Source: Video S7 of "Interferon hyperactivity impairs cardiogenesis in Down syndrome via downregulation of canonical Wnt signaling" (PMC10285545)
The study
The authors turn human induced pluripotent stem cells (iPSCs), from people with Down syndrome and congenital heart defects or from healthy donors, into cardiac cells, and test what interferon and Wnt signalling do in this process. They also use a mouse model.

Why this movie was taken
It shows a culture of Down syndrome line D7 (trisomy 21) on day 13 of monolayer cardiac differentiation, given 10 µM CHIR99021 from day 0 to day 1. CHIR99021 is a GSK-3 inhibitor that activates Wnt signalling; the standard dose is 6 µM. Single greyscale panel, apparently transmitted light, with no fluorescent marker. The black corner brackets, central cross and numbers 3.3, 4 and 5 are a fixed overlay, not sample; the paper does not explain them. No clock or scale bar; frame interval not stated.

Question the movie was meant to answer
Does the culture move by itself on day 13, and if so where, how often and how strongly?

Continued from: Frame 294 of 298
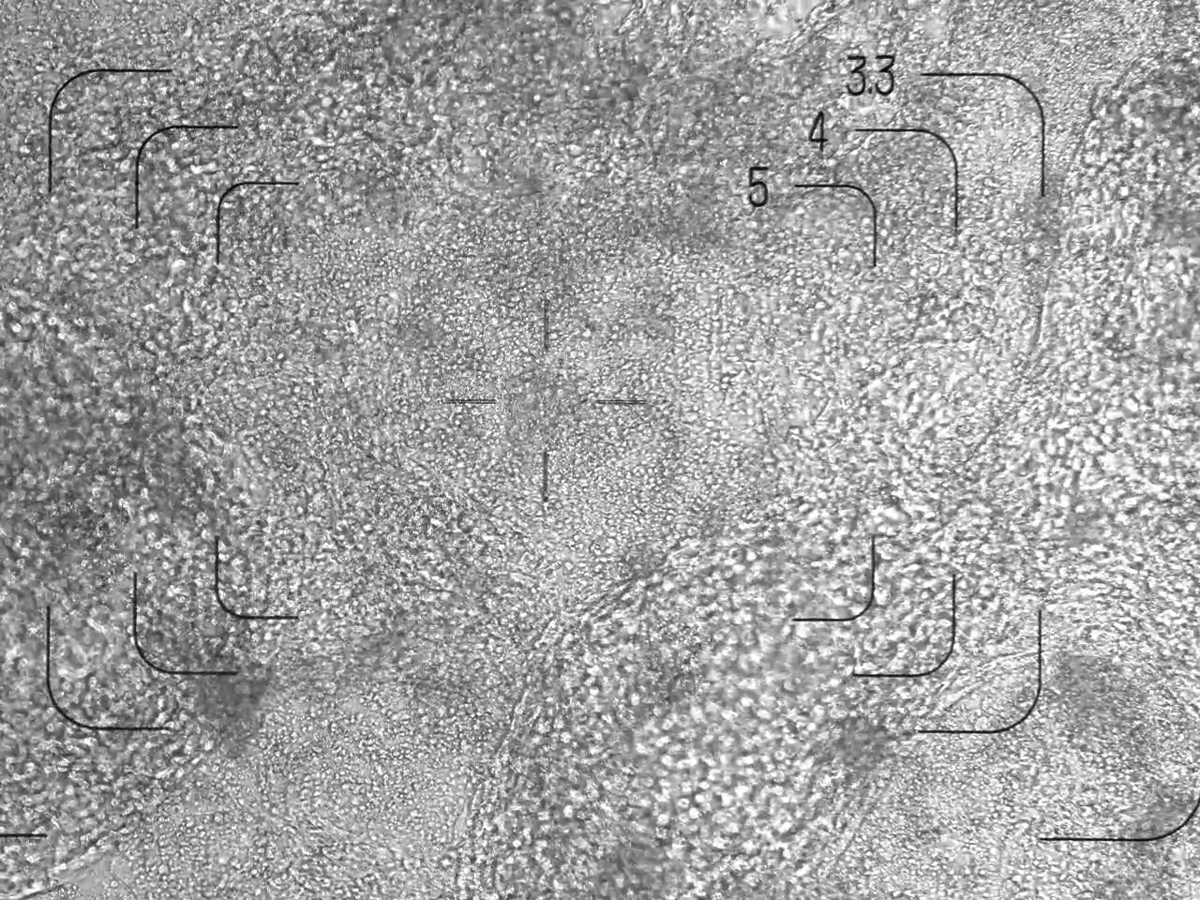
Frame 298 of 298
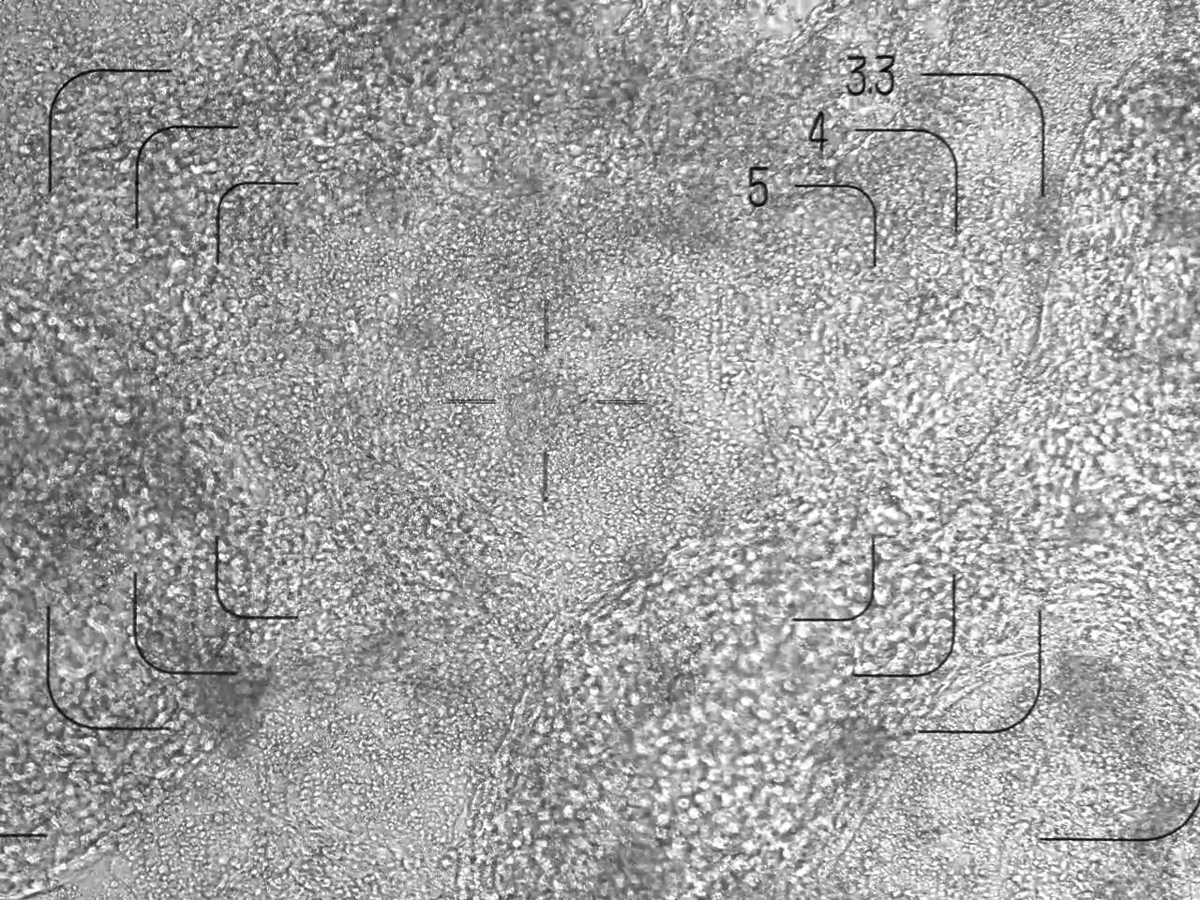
The sheet ends at rest, between beats. The ridge, the tissue beyond it, the opposite flank and the strands hold their places against the brackets, with only slight flicker in the grain. Only about 20 frames have passed since the last beat began, so the quiet is the normal pause while pacemaker currents rebuild toward threshold.

Over the whole movie the sheet beats spontaneously and as a coordinated unit: nine contractions about 32 frames apart, each with pull and full recoil, the same strength and the same pattern. Coarse tissue on both sides of the smooth centre does the moving, so functional, electrically coupled cardiomyocytes are very probably concentrated there, though nothing here labels them. Smooth areas may be anchored, stiff or non-muscle.

Calcium imaging with a cardiac troponin T stain could tell these apart. This field on its own cannot show whether the stronger Wnt push helped; that needs replicate 6 µM and healthy-donor cultures.

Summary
This trisomy 21 sheet beats by itself, rhythmically and as a coordinated unit. In other iPSC cultures, immature cardiomyocytes fire spontaneously, calcium entry drives sarcomere shortening, and relaxation follows as calcium is cleared. The movie shows that cycle's mechanical result: nine contractions, beginning near frames 25, 57, 89, 121, 152, 184, 214, 243 and 278. Each peaks about three frames after onset and is almost fully recoiled within about eight. All nine move the same tissue in the same directions by the same amount, so conduction and force are steady, with no failed or alternating beats. Contraction starts within about one frame in separate regions, which suggests fast electrical coupling; in other sheets too, contraction starts at several sites [PMC7511828]. The compression reset at 251 is not a beat. Between beats the ridge, strands and cobblestone areas return to their places, so contraction is reversible.

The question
Answered, apart from absolute units. The culture does move by itself on day 13. Where: the coarse ridge, the tissue beyond it and the opposite flank, together about half the field; the thin cobblestone centre and the other smooth areas barely move. How often: nine beats, 29 to 35 frames apart, averaging 31.6. The frame interval is not stated; at 25 to 30 frames per second this would be about 47 to 57 beats per minute. How strongly: moving regions typically shift by 0.3 to 0.65% of the field's width, with force and micrometres unmeasured. The companion movie, presumably the same line at 6 µM, also beats, but with roughly a third of the peak displacement, over less of the field and less evenly. That would fit a benefit of the stronger Wnt push, but one field per dose cannot establish it.

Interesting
1. Movement has a fixed geometry. On the flank opposite the ridge, tissue converges on a dark middle; on the ridge side, coarse tissue is drawn toward the bordering strands and stretches its margin with the smooth centre. Cardiomyocytes probably occupy the coarse tissue, beside stiffer, better-anchored or non-muscle cells. I am confident of the geometry, but not of cell identity. Troponin T and vimentin staining of the mapped field would test it.

2. The opposite flank relaxes about half a frame to one frame before the ridge side in every beat. The order is sure; the cause is a guess: longer action potentials, slower calcium clearance or greater load in thick tissue. Fast calcium and voltage imaging would separate these. Intervals also vary, from near 32 frames to 29 and then 35. This could be ordinary pacemaker variability, though dropped or repeated frames are possible; longer time-stamped recordings, with and without the pacemaker-current blocker ivabradine, would help.

3. Dark shadows, including the small spot beyond the ridge, drift slowly while the sheet beneath returns to place; the spot moves about 4% of the field's width. These are probably loose cell clumps above the sheet, perhaps dead cells. In other monolayers 10 µM CHIR99021 caused cell loss, more so at high density [PMC5989659], but that happened in the first day, so the link is weak. Focusing through the medium and viability staining would test it.

